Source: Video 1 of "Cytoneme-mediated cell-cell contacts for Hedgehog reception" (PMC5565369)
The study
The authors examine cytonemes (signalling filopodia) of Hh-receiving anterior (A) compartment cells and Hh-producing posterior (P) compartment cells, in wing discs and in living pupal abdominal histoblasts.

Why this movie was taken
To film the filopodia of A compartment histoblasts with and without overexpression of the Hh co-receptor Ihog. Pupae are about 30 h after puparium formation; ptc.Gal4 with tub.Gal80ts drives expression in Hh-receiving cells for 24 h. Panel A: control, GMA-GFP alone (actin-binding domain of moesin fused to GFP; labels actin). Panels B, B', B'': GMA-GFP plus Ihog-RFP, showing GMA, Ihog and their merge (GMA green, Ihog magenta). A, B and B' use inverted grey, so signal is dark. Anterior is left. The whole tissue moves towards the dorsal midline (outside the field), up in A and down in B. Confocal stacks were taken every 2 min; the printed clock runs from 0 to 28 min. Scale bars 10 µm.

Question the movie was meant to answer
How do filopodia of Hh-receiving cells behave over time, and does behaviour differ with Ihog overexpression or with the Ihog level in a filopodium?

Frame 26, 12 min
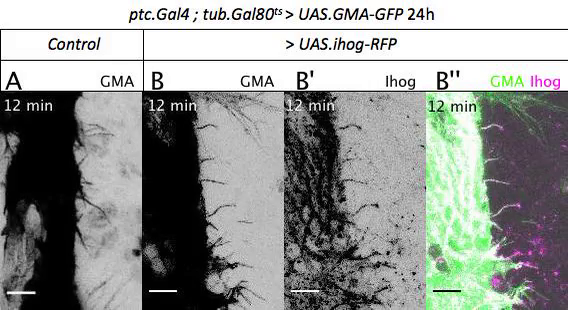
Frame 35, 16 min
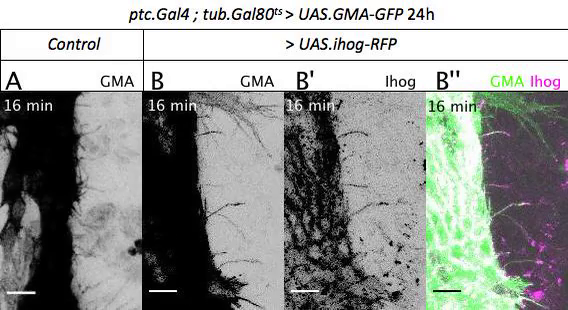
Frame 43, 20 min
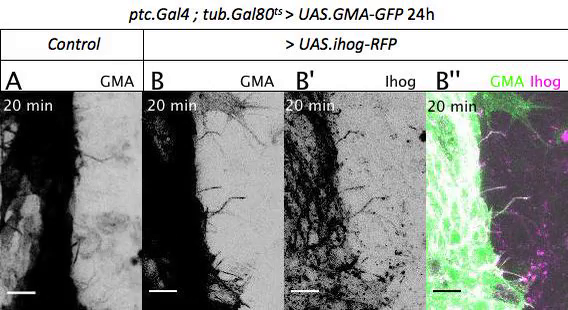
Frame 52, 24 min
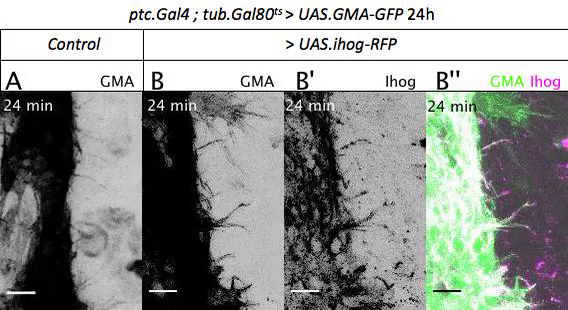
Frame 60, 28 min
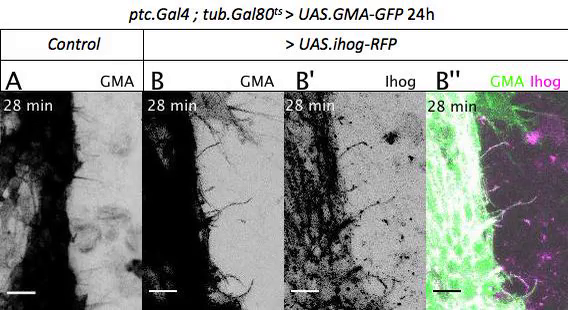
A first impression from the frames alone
Actin fades and returns inside a filopodium whose Ihog-labelled shaft stays in place. Seen: GMA along this shaft weakens at 14-16 min, recovers by 18 min, weakens again at 24 min and is almost absent at 26 min. Ihog remains clear along the shaft throughout, and the process then shortens by 28 min. Inference: the membrane may be held by Ihog adhesion while its actin core disassembles and is rebuilt, so the protrusion could survive temporarily as an actin-poor tether and retract only after a second actin loss. GMA-based lifetimes would then understate membrane lifetimes, possibly including those of control filopodia, which carry only GMA. Loss of focus should dim both signals, but unequal detection thresholds could still mimic the split.

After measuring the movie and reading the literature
Actin label fades and returns in one filopodium
In one of four measured signalling filopodia of fly cells, the actin label dropped to about a third, came back and dropped again within 14 minutes, while the Ihog label on the same shaft stayed bright; whether the actin itself went away is untested.

The tests that would settle this finding, raw z-stacks, a neutral membrane marker and a second actin reporter, are not available. One test that could be run, the width of the GMA line, leaned towards defocus in three of four dip frames. What follows is a confirmed observation with an open cause.

Hh-receiving histoblasts that overexpress Ihog keep some filopodia for most of the movie. In one of four measured in both channels, the straight process between the upper and the kinked one, GMA drops to about a third at 14-16 min, returns fully at 18 min, and drops again at 24-26 min. Ihog on the same pixels changes little. Two neighbours show no dip at 14-16 or 24 min, though both lose GMA at 26 min, so that frame is partly shared. A third neighbour shows a weak version. The panels are aligned, the shaft is not clipped and the signal recovers, so misalignment, saturation and bleaching fail as explanations.

The first reader's ending needs correction. Actin label is low, not gone, at 14-16 min, and at 28 min it partly returns while the process shortens. The movie does not show retraction following a final actin loss.

Outside this movie, one of three measured P-cell filopodia loses over half its GMA for three time points and regains it, but its Ihog is clipped and the merge red falls too, so it is only suggestive; two do not show it.

Real thinning and rebuilding of the actin bundle is my leading reading, below even odds. The main rival is optical. With 1 µm steps and a green-red focus offset, a thin flat shaft could dim more in green. A simple model reaches the observed size only near its worst case, and would have to do so in both frames of both dips, but the optics are unknown. A GMA-only shaft filmed every 30 s varies up to 1.6-fold between frames and never below 0.60 of its median. Bundling of two processes is also possible.

That Ihog adhesion holds the membrane is untested here; later work shows stabilisation through Ihog's extracellular domains, which fits but does not test it. The claim that GMA lifetimes are too short is not supported for this filopodium, which the authors arrow as high-Ihog at 24 min, and cannot be tested in controls.

The paper plots extent, not actin along a shaft. The nearest known result is cyclic actin growth and retraction in nanotubes pulled from axons. What would be new is the same in a native cytoneme.

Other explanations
1. Sampling in z with unequal green and red focus, about 35%. For: 1 µm steps; broader GMA line in three of four dip frames with Ihog unchanged; dips uniform along the shaft; a GMA-only shaft in Video 6 changes by up to 1.6-fold in 30 s, from focus or biology. Against: a simple Gaussian model gives a GFP/RFP ratio of at best 0.35, only with a sharp 0.8 µm axial width and a 0.4 µm colour offset, and 0.51 or more at 1.0 µm width; the observed ratio at 14-16 min is about 0.3 of its level at 12 and 18 min. Neighbours are spared. The objective's NA and colour offset were not found in the passages read, so it is not excluded.
2. Two bundled processes, one actin-rich and one Ihog-rich, about 15%. For: shafts of very different balance coexist and a later paper mentions bundles. Against: one line, no split visible.
3. GMA leaving filaments without actin loss, about 5%. No second reporter.
4. Other, about 3%. Bleaching, clipping, misalignment and repeated frames are rejected.

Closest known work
Nearest: PMC13578904 (opened, passages). Actin grows and retracts in cycles inside membrane nanotubes pulled from chick axons, with hardly any actin signal near the tip between cycles; ADF/cofilin proposed. Same: actin cycling in a membrane tube that persists. Left as new, if real: a native cytoneme in living tissue, with loss along the whole shaft.
PMC8410076 (opened, passages): Ihog stabilises cytonemes through extracellular FNIII domains, not its intracellular part; all GMA cytonemes carry Ihog-RFP; for non-stabilising IhogΔFn, RFP and GMA lifetimes and extents match controls, which speaks against GMA understating lifetimes. No GMA intensity over time in passages read.
PMC8131103 (opened, passages): Ihog trans-homophilic binding stabilises cytonemes; actin within one is not followed.
PMC9512826 (opened, passages): Ihog-overexpressing cytonemes stay static for hours, perhaps as bundles.
PMC12000455 (opened, passages): lateral spikes on cytonemes lack F-actin, the shaft does not.
PMC2910478 (opened, passages): uneven actin-binding proteins along filopodia.
The 2013 histoblast cytoneme paper was not found in the open collection.

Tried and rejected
Repeated frames, misalignment, clipping in F2: rejected. Global GMA dimming: absent at 14-16 and 24 min, partly present at 26 min. z-sampling: modelled, unlikely to give the full size alone but not excluded; the line-width test leans towards it. Automatic ridge search: mixes debris with shafts, not used as a frequency. F4: weak, changes shape, identity uncertain from 24 min. Video 2B top shaft: Ihog clipped. Seven searches for actin-poor persistent filopodia, cytonemes or nanotubes gave one close match.

